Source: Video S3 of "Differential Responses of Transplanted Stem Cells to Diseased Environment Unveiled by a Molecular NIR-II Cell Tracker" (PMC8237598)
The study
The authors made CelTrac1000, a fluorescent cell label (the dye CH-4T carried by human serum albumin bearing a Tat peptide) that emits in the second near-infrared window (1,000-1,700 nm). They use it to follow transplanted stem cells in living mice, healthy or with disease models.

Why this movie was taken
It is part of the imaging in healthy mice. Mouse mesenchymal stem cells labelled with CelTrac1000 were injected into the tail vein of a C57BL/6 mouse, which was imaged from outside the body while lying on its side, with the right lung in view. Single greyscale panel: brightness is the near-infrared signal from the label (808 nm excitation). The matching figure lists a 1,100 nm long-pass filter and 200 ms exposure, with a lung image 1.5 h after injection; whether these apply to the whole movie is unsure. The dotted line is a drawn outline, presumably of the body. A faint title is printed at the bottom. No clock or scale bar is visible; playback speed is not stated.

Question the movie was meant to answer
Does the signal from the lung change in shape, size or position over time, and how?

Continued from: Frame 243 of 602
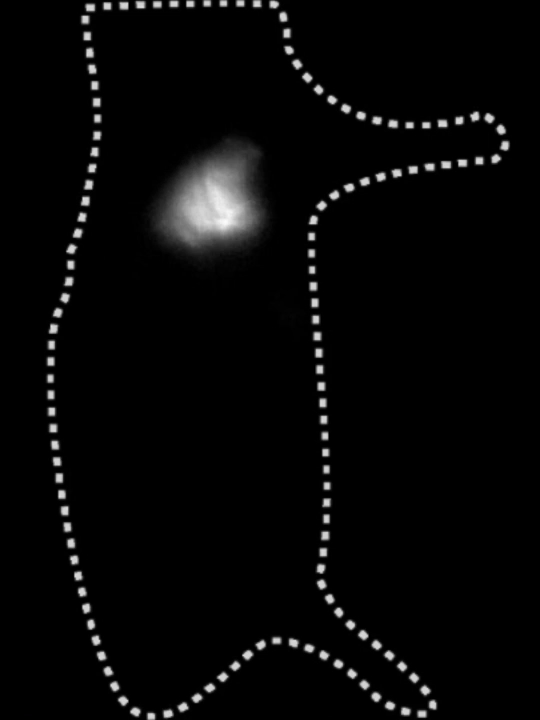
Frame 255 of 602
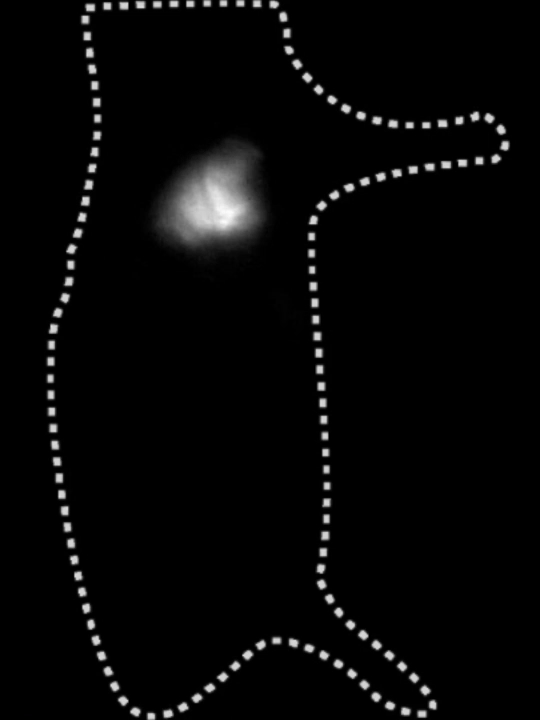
The right lung stays in an end-expiratory pause from frame 243 to 255, after finishing the last slight settling from the breath at 240. Its base does not move toward the abdomen, its dorsal edge does not spread, and the oblique band stays whole beside the dark streak, becoming slightly crisper as residual recoil presumably ends.

This stretch was followed closely enough that a breath like the earlier ones, with stretch or late recoil lasting two or three frames, should have left a trace. The quiet period is therefore probably real: about 15 frames have passed since the inflation at 240, so at the recent spacing of 15 to 20 frames the next breath is due. During the pause, lung recoil and the chest wall's outward pull presumably balance until the brainstem drives the diaphragm again.

The trapped stem cells keep their pattern, with no visible clearance.

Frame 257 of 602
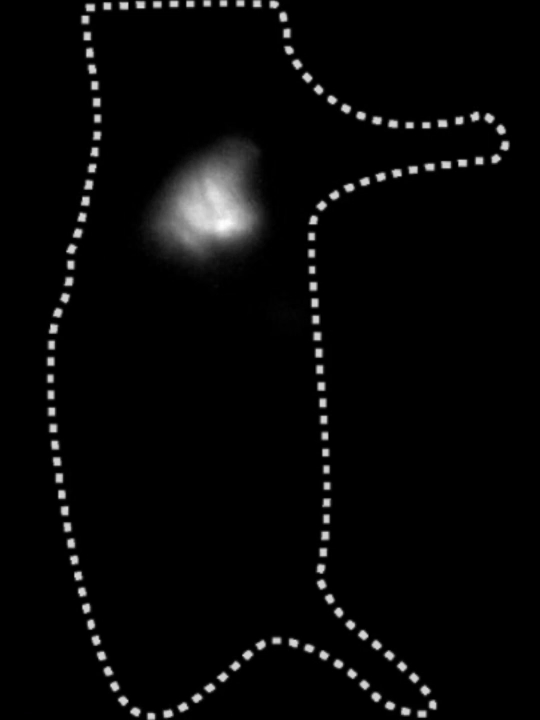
The right lung ends its pause and inflates: it is at rest at 255, stretched by 256 and still stretched at 257. Its base is drawn toward the abdomen and its dorsal edge spreads while the head-end tip barely shifts, again fitting a pull mainly by the diaphragm. The brightest ventral patch moves tailward with the base, a notch opens beside it, and the oblique band begins to separate from it, so tissue carries the trapped stem cells along.

This breath comes about 16 frames after the one at 240, the same as the interval before it, with no breath between.

After several earlier peaks the lung had largely recoiled one frame later; here it has not. The two frames may fall on either side of an unseen peak, both may precede it, or this breath may be slower; they cannot distinguish these. Recoil is not yet visible.

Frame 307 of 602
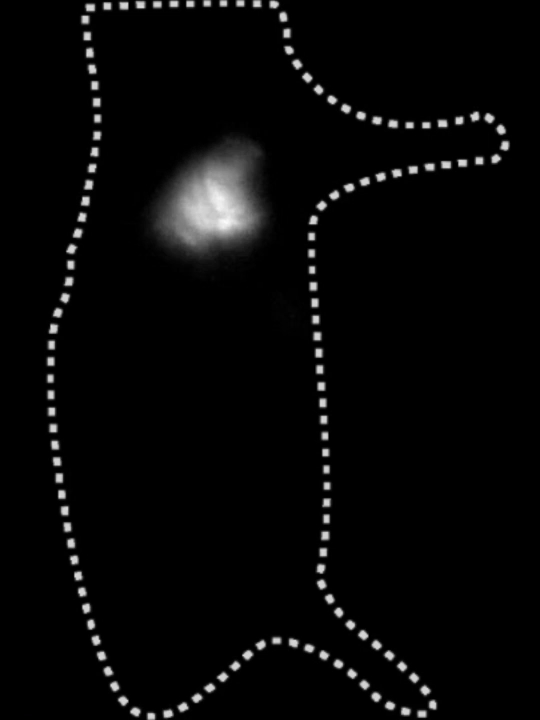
The right lung completes the recoil that was still missing at frame 257 and then takes three more breaths, the last still under way at 307. By 261 the base has drawn back toward the head and the oblique band is whole. The lung is stretched again at 273 to 274, at 291 and at 307, each time with the base reaching tailward, the dorsal edge spread to some degree and the ventral patch standing out beside a notched border. It is at or near rest between these breaths. At 305 the base has only begun to move, and at 307 the lung is enlarged, so this breath was caught as it happened rather than late in its recoil.

The breaths follow each other at about 16 to 18 frames, a steady spacing. The smaller stretch in these frames may mean that peaks fell between them, so it does not show shallower breathing. The trapped stem cells return to the same pattern after each stretch, with no visible clearance.

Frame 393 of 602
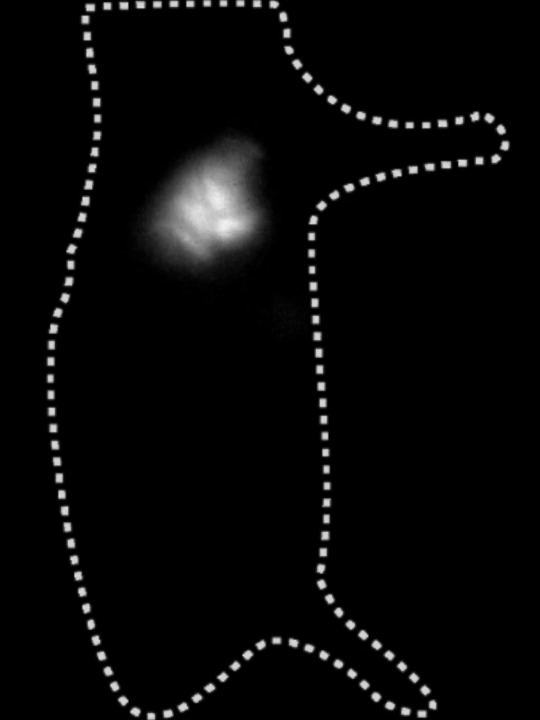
The right lung takes five breaths in this stretch, caught at frames 327, 345, 361, 377 and 393, and is near full inflation at the last. It is at rest at 391, so the stretch at 393 developed within two frames. Its base has moved toward the abdomen and its dorsal edge has spread outward while the head-end tip has barely shifted, so the diaphragm probably again supplies most of the pull. The oblique band has separated from the bright ventral patch, and the notch between the ventral and dorsal parts of the base has deepened. The lung is deforming much as in the first breaths, with the trapped stem cells riding on the tissue.

The breaths are about 20, 18, 16, 16 and 16 frames apart, so respiratory drive is steady and, if anything, slightly quicker than at the start. The stretch at 393 is as large as the largest earlier ones, which argues against breathing becoming shallower.

The faint ventral abdominal signal again brightens at each inflation, its source still unknown. At rest the lung's total signal is within about 2% of its level before the first breath, so no loss of labelled cells is visible.

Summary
The right lung holds many of the injected mesenchymal stem cells, probably stopped by their size in its smallest vessels, as seen directly in other mice (PMC7933415), so CelTrac1000 makes the moving tissue visible. The lung rests at nearly the same shape between breaths, presumably the end-expiratory balance between lung recoil and the chest wall's outward pull. Brief inflations interrupt this rest 23 times in frames 1-393, near frames 7, 27, 41, 63, 79, 98, 117, 132, 151, 171, 190, 204, 225, 240, 257, 273, 291, 307, 327, 345, 361, 377 and 393. The intervals average about 17.5 frames and range from about 14 to 22, without slowing. The base moves tailward and the dorsal edge outward while the head-end tip barely shifts, probably because the diaphragm does most of the pulling. Recoil takes only a few frames, with slight further settling. From frame 395 the movie replays a breath in labelled slow motion, looped four times. Real time is unknown. The stem cells ride with the tissue, without visible migration; the resting signal stays within about 2% up to frame 391, so no clearance is visible.

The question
The movie answers clearly that the lung signal changes shape, size and position in brief, reversible cycles. At the best-caught peaks (27, 171, 205 and 393) the labelled area grows by almost a third: the signal extends tailward and dorsally, the oblique band separates from the ventral patch and the tailward border becomes notched. The slow-motion loop orders the steps. The ventral patch brightens and moves tailward first (411), the band then splits at full stretch (419), and the patches rejoin during recoil (425) before rest (433-457). The loop holds each image and shows only a short rest, so it should not be used for the breathing rate. The mechanism is only partly answered. Unequal expansion and sliding of lobes fits the repeated splitting, but individual lobes cannot be identified, and rib shading or tissue overlap may contribute. No heartbeat component is seen in the resting lung.

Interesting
1. The lung base and internal bands move far more than the head-end tip. I am confident of the uneven motion, less of its cause. Tissue movement growing toward the diaphragm is known from X-ray work in mice (PMC9345384), but regional ventilation or lobes sliding could add to it. The filling and emptying images in the loop (411 and 425) also differ at similar size, as if lobes did not fill and empty along exactly the same path. Respiratory-gated micro-CT registered to this signal could separate lobes, ribs and overlap.

2. The total lung signal rises by about a quarter at the best-caught inflations and falls back within a few frames. Cells cannot arrive and leave that fast, so inflation probably brings more labelled tissue into view or nearer the body wall. The rise is certain in the displayed signal, its cause a guess. Cell numbers estimated from such images should be taken at one breathing phase; raw intensities alongside an airflow trace could test this.

3. A very faint ventral abdominal patch, just tailward of the chest, is barely detectable at rest and strengthens at all 23 inflations. It could be labelled cells, released dye, autofluorescence or scattered lung light, and breathing may simply move it nearer the surface; confidence in any source is low. Unlabelled and dye-only mice, longer exposures and excised organs with histology could distinguish these.

